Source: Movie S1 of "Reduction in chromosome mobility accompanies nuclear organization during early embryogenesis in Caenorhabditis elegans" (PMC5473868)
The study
The authors film a pair of homologous chromosomal loci in interphase nuclei of living early Caenorhabditis elegans embryos, track them in 3D, and measure how the distance between them changes over time at several stages from 2 to 48 cells.

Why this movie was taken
It is the representative tracking example for the 2-cell stage. A lacO repeat inserted in the genome is bound by GFP::LacI (green), expressed under the pie-1 promoter. Two strains were used (AV221 and CAL0872); which one is shown is not stated. The white balls are overlaid markers of the two lacO spots, the yellow ball marks the centre of the nucleus, and the lines are the spots' trajectories; the meaning of the line colours is not stated. Spinning-disk confocal, nine planes 2 µm apart, every 20 s, at 25 °C, tracked in Imaris. Single panel; clock in min:sec, 00:00 to 08:00. Scale bar 5 µm.

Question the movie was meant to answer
How do the two loci move, relative to each other and within the nucleus, during interphase at the 2-cell stage?

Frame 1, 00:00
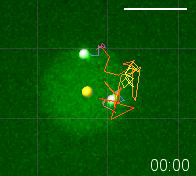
The system is one interphase nucleus in a two-cell C. elegans embryo, with a homologous pair of loci tagged for tracking. One copy comes from the egg and one from the sperm. GFP::LacI made from the maternal pie-1 promoter binds the lacO array on each, and unbound protein probably accounts for the dimmer glow that fills the nucleus. From other work, cycles at this stage are rapid with negligible gap phases (PMC5977546), so interphase is spent largely replicating DNA, with little zygotic transcription. Chromatin is a long polymer jostled by thermal and ATP-dependent forces, and restrained by its own connectivity, crowding and contacts with the nuclear envelope. The experiment asks how far each locus wanders under these constraints, and whether the homologs approach, separate or stay independent.

At the start the homologs are clearly unpaired, about 4.3 µm apart in projection within a nucleus roughly 6–7 µm across. One lies near the nuclear edge, about 3 µm from the centre marker; the other sits about 2 µm from it, though depth could make either more peripheral. The haze is diffuse, with no condensed chromosomes outlined, consistent with interphase. The overlaid paths already extend beyond the present nuclear glow, which is centred on the marker, so the nucleus may be about to grow as well as shift, and locus motion should be judged against both its centre and its edge.

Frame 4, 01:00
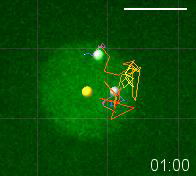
The homologs move by different amounts and in different ways this minute, as expected if each locus is driven mainly by local chromatin forces within its own tethers. The peripheral copy drifts about 1.1 µm along the nuclear edge in successive small steps, staying about 3 µm from the centre. The inner copy moves back and forth instead, with steps of roughly 0.5, 1.3 and 1 µm but a net shift of only about 0.7 µm.

Their projected separation stays near 4.3–4.5 µm for 40 s, then drops to about 3.1 µm. The centre marker stays put, and the two loci turn around it in opposite directions, so simple in-plane rotation or drift of the nucleus cannot explain the approach. One 20 s drop is not evidence of pairing, and depth changes are hidden here. The edge-hugging path could reflect envelope contact, or merely confinement. The nuclear glow looks slightly wider, possibly interphase growth by nuclear import.

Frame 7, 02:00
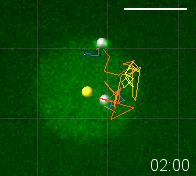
The homologs' approach reverses, so the closeness at 01:00 was a transient encounter in projection rather than stable pairing. Their projected separation climbs from about 3.1 to 3.9, 4.4 and then 4.5 µm, back near its starting value. Most of this probably reflects each locus being jostled within its own chromatin tethers.

The peripheral copy jumps about 0.8 µm outward in the first 20 s, then makes smaller steps and ends about 4 µm from the centre. The inner copy first moves outward, makes a fast 1.9 µm jump inward by 01:40, then barely shifts, settling about 1.5 µm from the centre. The outer locus moves radially while the inner one swings around the centre, so rigid in-plane rotation or drift again cannot explain the change.

The outward excursion takes the peripheral locus from a little inside the nuclear edge right up to it. The nucleus is growing, now about 7.7 µm across, but its edge advances only about 0.2 µm this minute against 1 µm for the locus, so the chromatin itself moves toward the rim. Contact with the envelope is possible there, but attachment remains unproven.

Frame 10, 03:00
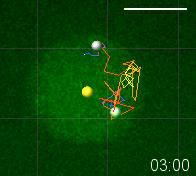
The homologs move apart to their widest projected separation so far, with no sign of an attraction holding them together. Their distance rises from about 4.5 to 4.8 µm, stays there for 20 s, then reaches about 5.5 µm at 03:00.

The formerly inner copy does most of this, taking three steps of about 0.5–0.6 µm that carry it from 1.5 to roughly 2.7 µm from the centre. Its central position was therefore temporary. The peripheral copy shifts back inward to about 3.4 µm, then partly outward again, for a net displacement of only 0.5 µm. That reversal fits local confinement near the rim, though it does not show what provides it.

Both loci move outward in the last 20 s, but the nuclear glow does not expand enough to explain a roughly 15% jump in separation. Independent chromatin motion remains the simplest explanation, perhaps with a small contribution from nuclear growth or deformation; motion in depth remains unresolved.

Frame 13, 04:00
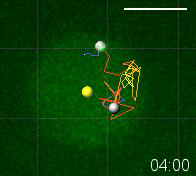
The homologs come closer and then part again, mostly because one locus moves while the other stays almost still. Their projected separation falls from about 5.5 to 5.2 µm, then more sharply to 4.4 µm by 03:40, and rebounds to 5.0 µm. The more mobile copy takes a step of roughly 0.8 µm and retraces much of it 20 s later. Both moves run around the nucleus, so its distance from the centre stays near 2.5 µm. This recoil is what a chromatin segment pulled back by its own polymer would do, though random reversal looks the same over so few steps.

The peripheral copy shifts about 0.3 µm in the first 20 s, then barely 0.1 µm per step. Its confinement is probably local, because its homolog roams in the same nucleus. The nucleus keeps growing, from about 8.1 µm across to roughly 8.6–8.8 µm, and its diffuse edge now lies about 0.6 µm beyond this locus, which has stayed 3.7–3.8 µm from the centre. Interphase growth is therefore not carrying the locus outward, and tight envelope tethering is harder to support, although depth remains hidden.

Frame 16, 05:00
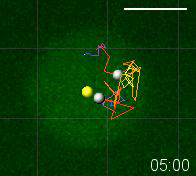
Both loci become much more mobile, and the homologs reach their closest projected approach so far. The outer copy abandons its nearly fixed site, taking three steps of about 1.0–1.3 µm that carry it a net 2.7 µm, first toward the centre and then around it and slightly outward. Its own GFP signal is visible beside its marker at 04:40, so this departure is real; its earlier stillness was temporary, and whatever held it near the rim was not lasting.

The other copy takes increasingly large steps of roughly 1, 2 and 2.9 µm, reaching about 3.9 µm from the centre before returning to about 1 µm. Separation stays near 5.0 µm until 04:20, then drops to 3.8 and 2.4 µm.

During that fall the loci move in nearly opposite directions, which excludes simple nuclear drift. Because both speed up together, a nucleus-wide cause is plausible, such as tumbling in depth or loosening of chromatin constraints, but neither is shown. This copy's spot is no longer seen clearly beside its marker as the signal fades, so uncertain localisation could enlarge its steps. The nuclear glow remains diffuse, so there is no sign of chromosome condensation. At 2.4 µm the homologs are still clearly unpaired.

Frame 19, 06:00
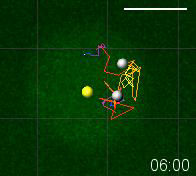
The homologs stop approaching and now move partly in concert, staying about 2.4–2.8 µm apart in projection while each still takes steps of roughly 0.7–1.6 µm. Both shift outward to the same side first; then the outer copy moves mainly outward while its homolog turns about 25° around the centre in a similar overall direction; and both partly retrace their moves in the last 20 s. This is unlike the opposed moves that brought them together.

A bodily shift of the nucleus is an unlikely cause, because its glow stays centred on the marker to within about 0.2 µm. Rigid in-plane rotation also fails, since the two loci turn by different angles. Tumbling in depth, deformation or flow of the nucleoplasm could add a shared component to each locus's own chromatin motion, and three steps may agree by chance. Physical linkage would also give correlated steps, but at this distance, and with unequal steps, pairing is not supported.

The outer copy reaches about 4.5 µm from the centre, back at the nuclear rim, before falling to 3.6 µm; its homolog leaves the centre and settles near 2.5 µm. The nucleus is now about 9 µm across, and its haze stands out less from the cytoplasm. Dilution by growth, bleaching or loss of nuclear retention could each contribute; these frames cannot separate them.

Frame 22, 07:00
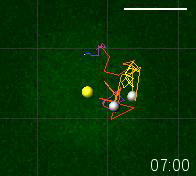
The homologs reach their closest projected approach yet, about 1.7 µm, then travel together rather than pairing. In the first 20 s they move differently: the outer copy shifts about 0.8 µm, partly outward, while its homolog jumps about 1.6 µm, both toward the centre and around it, leaving them near 2.6 µm apart. The homolog then recoils almost to its starting point as the outer copy sweeps about 1.4 µm around the nucleus, and this closes the gap.

In the last 20 s both move about 1 µm the same way, each turning roughly 20° around the centre at nearly constant radius. Their separation barely changes. Rotation of the whole nucleus fits this single step, possibly driven by its centrosomes and microtubules, though neither is labelled. A simple shift of the nucleus fits less well, because its glow stays centred on the marker while the loci move 1 µm. One matching step could also be chance.

Sharing a ride can therefore mimic linkage. The markers remain distinct, but the spots' own glow is hard to see beside them and depth is unresolved. The nuclear haze is faint, and it still outlines no condensed chromosomes.

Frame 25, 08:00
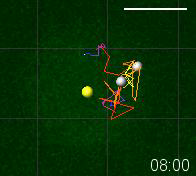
The homologs come within about 1 µm in projection, their closest yet, and then part again, so this too looks like a transient encounter rather than stable pairing. They arrive in turn: the inner copy swings 2.6 µm around the nuclear centre while the outer one barely moves, and 20 s later the outer copy makes a similar 2.7 µm jump in the same direction, ending near the nuclear rim. At 07:40 they are nearest, but by 08:00 the inner copy has retreated about 1 µm and the gap is 1.8 µm.

Because the large moves are staggered, simple in-plane rotation of the whole nucleus, which fitted the last step at 07:00, does not explain this minute. Local chromatin motion, deformation or tumbling in depth remain possible. The spots' own glow can no longer be made out beside the markers, so tracking error may inflate these jumps, and with depth hidden the true gap could be larger.

Over eight minutes separation ranges from about 1 to 5.5 µm, with bigger steps after 04:00, while the nucleus grows to about 9.6 µm across. This fits mobile, loosely confined loci without demonstrated lasting association. The nucleus still holds GFP::LacI faintly above the cytoplasm, so nothing here shows envelope breakdown or mitotic onset.

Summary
In this two-cell interphase nucleus, GFP::LacI marks two homologous lacO loci, and its unbound fraction probably gives the nuclear glow. From other work, thermal and ATP-dependent forces move chromatin, while its polymer connections, crowding and the envelope restrain it. The loci began unpaired, about 4.3 µm apart in projection. They approached to 3.1 µm at 01:00, returned to 4.5 µm by 02:00 and reached 5.5 µm at 03:00. Until 04:00 one locus stayed near the rim, almost still at the end, while its homolog roamed. After 04:00 both took larger steps and the outer locus left its site. Separation fell to 2.4 µm at 05:00, and was 2.6, 1.7 and 1.8 µm at 06:00, 07:00 and 08:00, with a minimum near 1 µm at 07:40. Some steps between 05:00 and 07:00 were shared, but over the whole movie their movements were not correlated. The nucleus grew throughout, from about 6.4 to 9.6 µm across, as its glow faded without outlining condensed chromosomes.

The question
The homologs move substantially and unevenly, reversing often, and explore only part of the nucleus. They end closer than they began, although the nucleus grew: every frame through 04:00 shows more than 3 µm (mean 4.5 µm), and every one from 05:00 shows under 3 µm (mean 2.1 µm). As a share of nuclear diameter, the gap falls from about two thirds to one fifth. "Transient" fits the encounters at 01:00 and 07:40, but overlooks this net approach. Stable pairing is not shown. The movie answers the question partly. Frames 00:00 to 04:00 show separated loci with different mobility; 05:00 to 08:00 show the approach and some shared motion. The nucleus stays centred in view, so drift does not explain these paths, but depth is hidden, rotation or tumbling is not removed, and one nucleus cannot establish a stage-wide trend.

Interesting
First, both loci stay largely within one half of the nucleus, seen in projection. This could reflect chromosome arrangement inherited from mitosis or restricted territories. Confidence is moderate for the pattern and low for the cause. Tracking from nuclear reformation, with centrosomes and envelope labelled, in many nuclei would test it.

Second, mean step length roughly doubles after 04:00, from 0.4 to 1.1 µm per 20 s for the outer locus and 0.7 to 1.5 µm for its homolog. Chromatin constraints might loosen as replication advances or the nucleus enlarges, or the nucleus might tumble. The outer locus's departure is secure, because its GFP spot is visible at 04:40. Confidence is otherwise low, because from about 05:00 the spots' own glow is rarely distinguishable beside the markers, so tracking error could inflate steps. A PCNA reporter, fiducial envelope marks and a brighter tag would separate these possibilities.

Third, the nucleus widens all through the movie, roughly threefold in volume if it is spherical, while its glow weakens. Up to 04:00 the glow falls less than this growth would dilute it, so import probably continues; afterwards it falls faster than growth predicts, which suggests bleaching or falling nuclear retention before mitosis. The surroundings darken too, favouring some bleaching. Confidence is moderate for the growth and fading and low for the causes of fading. Imaging at lower light dose with histone and envelope markers through mitotic entry would tell.

